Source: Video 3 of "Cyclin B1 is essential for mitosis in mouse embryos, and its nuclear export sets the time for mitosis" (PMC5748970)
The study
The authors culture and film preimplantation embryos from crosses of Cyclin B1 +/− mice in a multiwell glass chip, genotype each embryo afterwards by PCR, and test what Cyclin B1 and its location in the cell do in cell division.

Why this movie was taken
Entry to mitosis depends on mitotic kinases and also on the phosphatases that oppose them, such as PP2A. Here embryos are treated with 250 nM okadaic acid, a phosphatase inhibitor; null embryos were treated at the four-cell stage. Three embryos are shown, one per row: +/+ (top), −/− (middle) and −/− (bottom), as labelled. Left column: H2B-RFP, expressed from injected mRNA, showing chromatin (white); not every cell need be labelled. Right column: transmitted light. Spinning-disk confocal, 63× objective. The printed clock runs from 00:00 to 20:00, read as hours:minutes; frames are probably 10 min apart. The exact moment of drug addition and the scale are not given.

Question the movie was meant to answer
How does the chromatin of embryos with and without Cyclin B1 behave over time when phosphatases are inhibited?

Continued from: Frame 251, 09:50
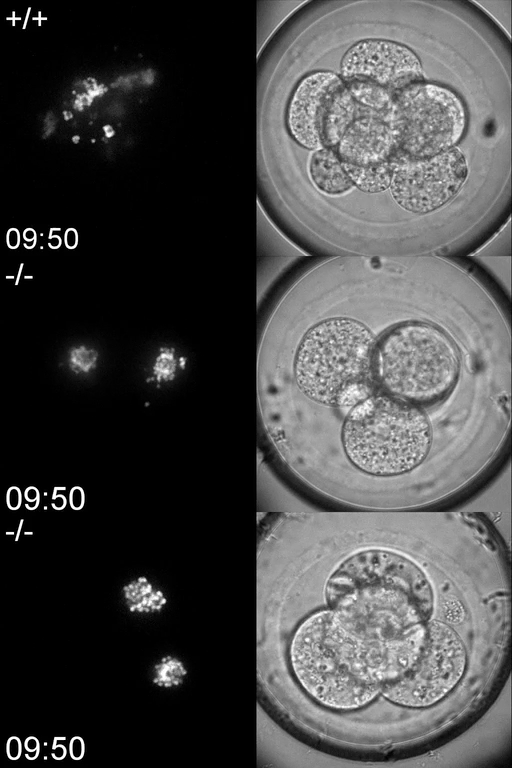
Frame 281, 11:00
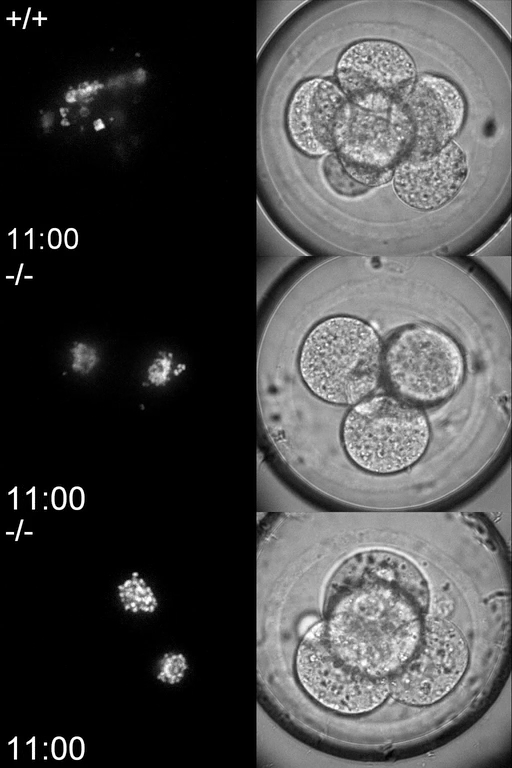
Chromosomes of both genotypes remain unsegregated into a seventh hour, while the cortex keeps reshaping the cells. In the lower null embryo, the central blastomere gradually resolves from a creased mass into a sphere by 11:00, its crease fading without chromosome segregation. A clear, granule-free vesicle appears between 10:20 and 10:40 where the uppermost blastomere meets its neighbour, then settles against that neighbour. It is probably a bleb squeezed out by cortical contraction, though its parent cell and whether it has detached are unclear.

The +/+ chromatin is losing its separate chromosomes. The brightest set is now a fused, lumpy mass, one stray group is a single compact block, and small rounded bodies with dim centres, about a quarter of an interphase nucleus across, lie beside them by 10:40-11:00. They could be over-compacted chromosomes sticking together, micronucleus-like bodies or early degeneration; H2B alone cannot tell. The null chromosomes stay as separate beads, so the genotypes now look different.

One lower-null set opens into a ring around a dim centre by about 10:40 and keeps it to 11:00, while the other draws in its extension. Rings therefore recur without Cyclin B1, keeping weak spindle organisation plausible, although rotation could reveal a hollow cluster. The middle null's better-focused set keeps its outliers.

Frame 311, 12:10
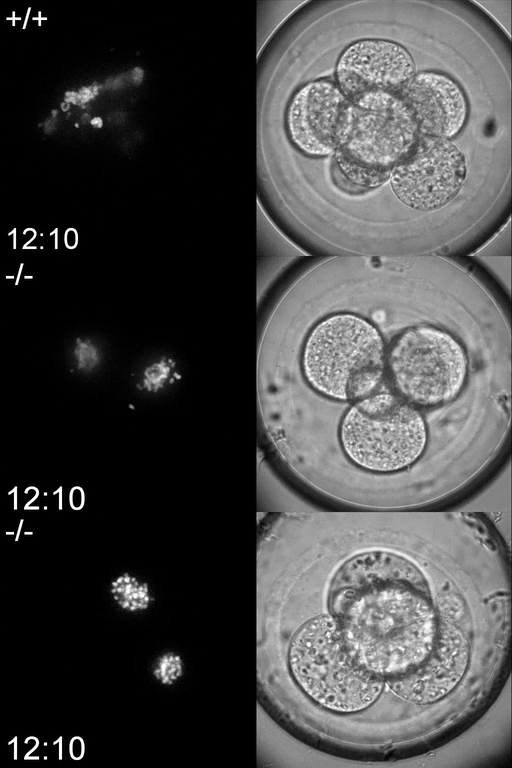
Chromosomes of both genotypes stay unsegregated, now more than seven hours after becoming individualised, so the mitotic block still does not depend on Cyclin B1. The lower null's ring loses its dim centre and becomes a compact beaded cluster, another transient ring that fits weak spindle organisation or simple rotation. In the middle null, the lone chromosome or fragment shifts around its set but stays about 1.2 nuclear diameters away, so nothing is steadily pulling it in or out. The +/+ chromatin keeps its fused masses and a small hollow body beside them.

The cortex remains more active. The lower null's clear vesicle stays distinct until 11:40, but by 11:50 a clear pocket lies within the uppermost blastomere's outline instead. The vesicle was therefore probably that cell's bleb, still connected and now being drawn back, although it could have slid over the cell.

In the middle null, a small rounded outline emerges where the three visible blastomeres meet, becoming distinct from 11:30 onward. It could be the small bright body, perhaps a polar body, last seen at this junction around 11:00, or part of the hidden fourth blastomere shifting into view; no chromosome segregation suggests a daughter cell.

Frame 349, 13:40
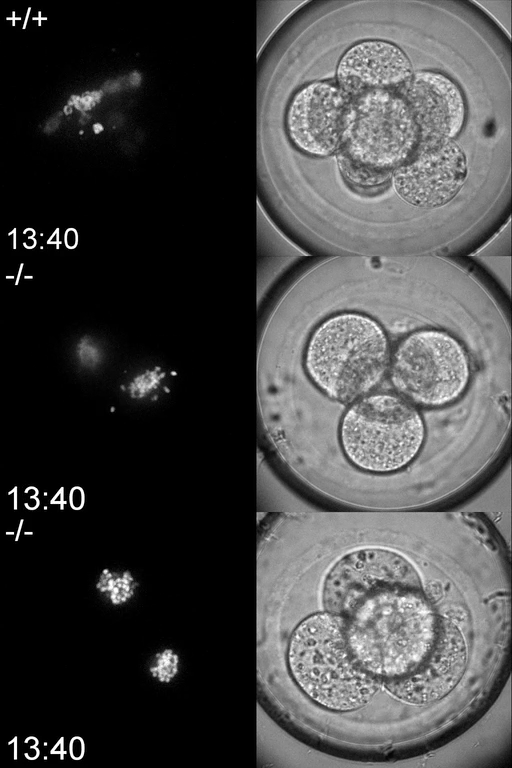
Chromosomes of both genotypes remain unsegregated, about nine hours after becoming individualised, so the block holds without Cyclin B1 and now looks almost static. The fused +/+ chromatin barely moves. The middle null's better-focused set stays loose and slightly elongated with separate outliers; it shifts by about half a nuclear diameter and its lone chromosome or fragment goes with it, so the cell or embryo is probably turning. That outlier also dims and brightens, probably by crossing the focal plane. One lower-null set moves sideways while its beaded mass becomes more notched. The uppermost blastomere shifts the same way and the set overlies it, so cell movement may explain the displacement better than spindle force.

The lower null's clear pocket is still conspicuous at 12:50, then blurs; by 13:40 only a pale patch marks the same place, beside the central blastomere, under a smoothly domed outline. It may be retracting, or may simply have turned out of focus.

In the middle null, the small rounded outline is lost from about 13:10, leaving dark overlap zones on the inner sides of all three blastomeres. It was therefore probably part of the hidden fourth blastomere rather than a new fragment.

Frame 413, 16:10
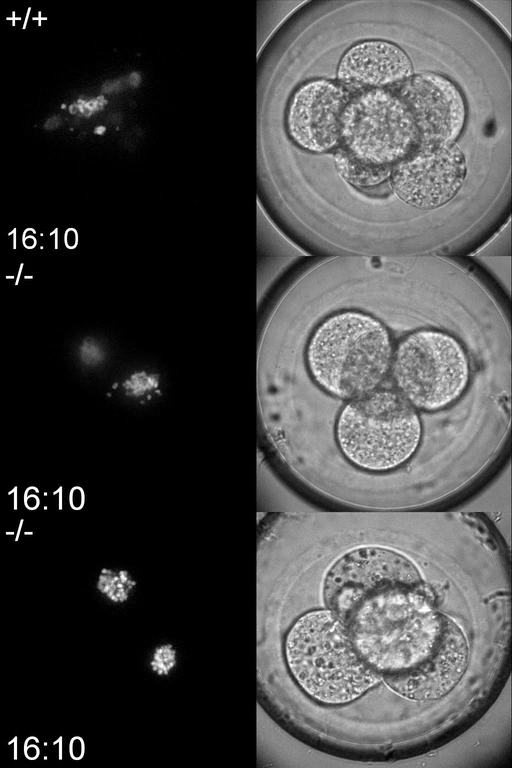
Chromosomes of both genotypes remain unsegregated more than eleven hours after becoming individualised, so the block holds without Cyclin B1. The fused +/+ chromatin barely moves. In the middle null, a bright outlier on one side of the better-focused set is no longer distinct by 15:20, while the lone chromosome on the opposite side swings around and appears slightly closer. Its blastomeres also draw together, so rotation or a focal shift is as likely as spindle-driven movement. The lower null's sets stay beaded, one becoming slightly rounder.

The lower null's cortex is not fully still. A small rounded lobe shows again by 14:10-14:20 where the uppermost and central blastomeres meet, exactly where the clear pocket had blurred, and it persists, so the pocket was probably never fully drawn back. Another lobe appears along the central cell's upper margin by 15:40. Late blebbing from residual contractility or a weakening cortex is probable. The central cell's cytoplasm also becomes patchier, perhaps from organelle clumping or declining health.

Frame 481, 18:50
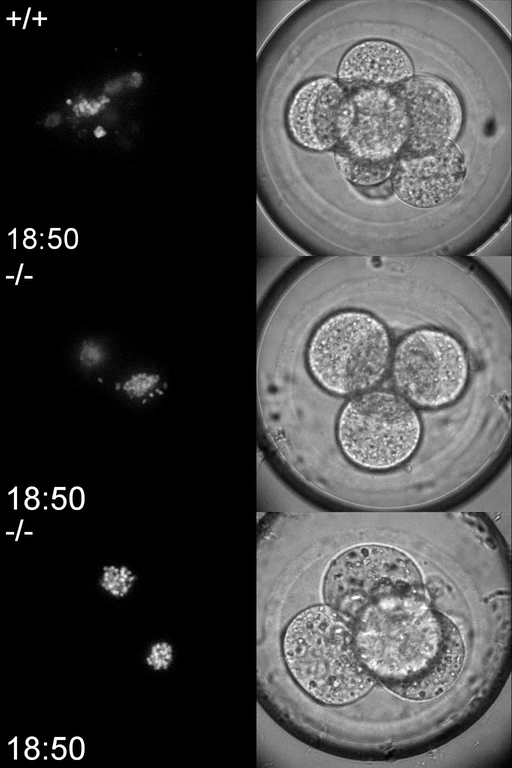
Chromosomes of both genotypes remain unsegregated about fourteen hours after becoming individualised, so the block persists without Cyclin B1. The fused +/+ chromatin keeps its arrangement. In the middle null, an outlier that may be the same lone chromosome changes position around 16:30, as the signal dims, then stays about 1.3 nuclear diameters from its set through 18:50. A single shift followed by hours without separation fits a turn of the cell or a focal change better than spindle force. The lower null's upper set becomes rounder and more evenly beaded, which fits weak directional pulling, although rotation could contribute.

The lower null's cortex and cytoplasm still change. Its central blastomere's upper edge is uneven, with a clear pocket at 17:30; by 18:50 dark granules and irregular small bodies crowd there above a more sharply rounded cell. The lobe beside the uppermost blastomere persists but becomes less conspicuous. Blebbing or partial fragmentation is probable, and declining cell health after prolonged phosphatase inhibition may contribute, but no frame shows lysis. The +/+ and middle null blastomeres mostly just shift against their neighbours.

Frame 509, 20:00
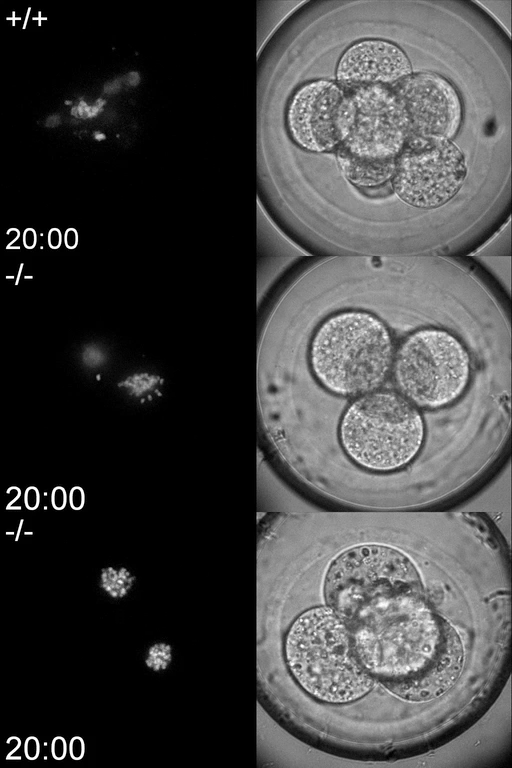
Chromosomes of both genotypes end the movie unsegregated, more than fifteen hours after becoming individualised, so no labelled cell completes mitosis with or without Cyclin B1. The middle null's lone outlier brightens around 19:20 but barely moves, while the neighbouring set blurs, which suggests a focus change rather than spindle-driven movement. The lower null's two sets remain clusters of separate beads. The +/+ chromatin holds its place as fused masses with a few dots, and its outer sets are too blurred to tell compact chromosomes from small rounded bodies.

Only the lower null's cortex visibly changes: granular bodies crowd between its uppermost and central blastomeres, and a rounded outline appears along one side of the central cell by about 19:10 and persists. Continued blebbing or fragmentation is probable, perhaps with declining health.

Overall, chromatin in these null embryos can condense, individualise and lose its rounded nuclear arrangement when okadaic acid restrains phosphatases, probably through residual Cdk activity. This movie includes no untreated null and measures neither kinase activity nor the nuclear envelope, so it cannot show by itself that the drug rescued a G2 arrest or full mitotic entry.

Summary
Mitosis begins when Cdk phosphorylation outpaces phosphatases such as PP2A, and ends when phosphatases remove those phosphates. Cyclin B1 normally supplies much of the kinase activity. Here okadaic acid restrains the phosphatases. At 00:00 every labelled nucleus is round and decondensed. The +/+ blastomeres bulge apart within about an hour and the middle null's by 02:00-03:00, before their chromatin visibly condenses; the lower null rounds up only between 03:20 and 04:00. Null chromatin condenses first, gradually: in the lower null clearly by 02:30-03:00, in the middle null from about 03:00 in one nucleus and 03:40 in the other. The +/+ chromatin follows between 04:10 and 06:00, cell by cell. Chromosome sets lose their rounded arrangement from 04:30 in both genotypes, probably as the nuclear envelope breaks down, then clump, scatter or form rings without a stable plate or anaphase. Blastomeres of both genotypes bleb and furrow transiently, probably through cortical contraction, without completed cleavage of a labelled cell. Null chromosomes remain as condensed beads until 20:00, while +/+ chromosomes fuse into lumps and small hollow bodies. The lack of segregation fits a blocked mitosis, since exit needs the inhibited phosphatases.

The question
With phosphatases inhibited, chromatin condenses into individual chromosomes with or without Cyclin B1, then stays unsegregated. The movie answers this descriptive question clearly for the labelled cells: compare smooth nuclei at 00:00, individual chromosomes at 04:40, disorganised sets at 06:20 and unsegregated chromatin at 11:00 and 20:00. It only partly answers whether okadaic acid restores mitotic entry. In the companion Video 2, apparently untreated, a null nucleus condenses into thick cords over about two hours and then decondenses, always keeping its round outline. Condensation alone is therefore not the drug's effect; what is new here is the loss of the round outline and the failure to return to interphase. Residual Cyclin A2- or B2-bound Cdk probably suffices, but neither kinase activity nor the envelope is marked, and one +/+ and two null embryos at different stages are few.

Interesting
1. Null chromatin starts condensing before +/+ chromatin but waits longer before its round outline collapses: from about 50 minutes to more than two hours, against roughly 20-40 minutes in the three focused +/+ nuclei. Without Cyclin B1, cells may linger in a prophase-like state until kinase activity suffices for envelope breakdown. In human cells lacking cyclin B, envelope breakdown is likewise the final barrier, and blocking PP2A inhibition as well leaves cells in a prophase-like state that reverts (PMC7265243). Confidence is low to moderate. Test in stage-matched embryos carrying Cdk-activity and envelope reporters, adding back Cyclin B1.

2. The +/+ chromosomes scatter most from 05:40 and later fuse into lumps and small hollow bodies, whereas null sets stay more cohesive and beaded. Cyclin B1 might strengthen spindle forces, or smaller eight-cell-stage blastomeres might behave differently. Sets from neighbouring +/+ blastomeres also overlap in the image, which exaggerates scattering. The hollow bodies could be micronuclei or dying chromatin. Test by labelling tubulin, kinetochores and lamin in stage-matched embryos, with and without nocodazole.

3. Blastomeres of the +/+ and middle null embryos loosen one to several hours before their chromatin condenses, so this is probably a cortical or adhesion response rather than mitotic rounding; okadaic acid causes loss of cell-cell contact in other cells (PMC3721204). The lower null rounds only after condensation has begun, and in Video 1, apparently untreated, blastomeres also round and flatten on their own, so confidence is low. Test whether Cdk1 or myosin inhibition prevents it, with vehicle controls and imaging of E-cadherin and phosphorylated myosin.

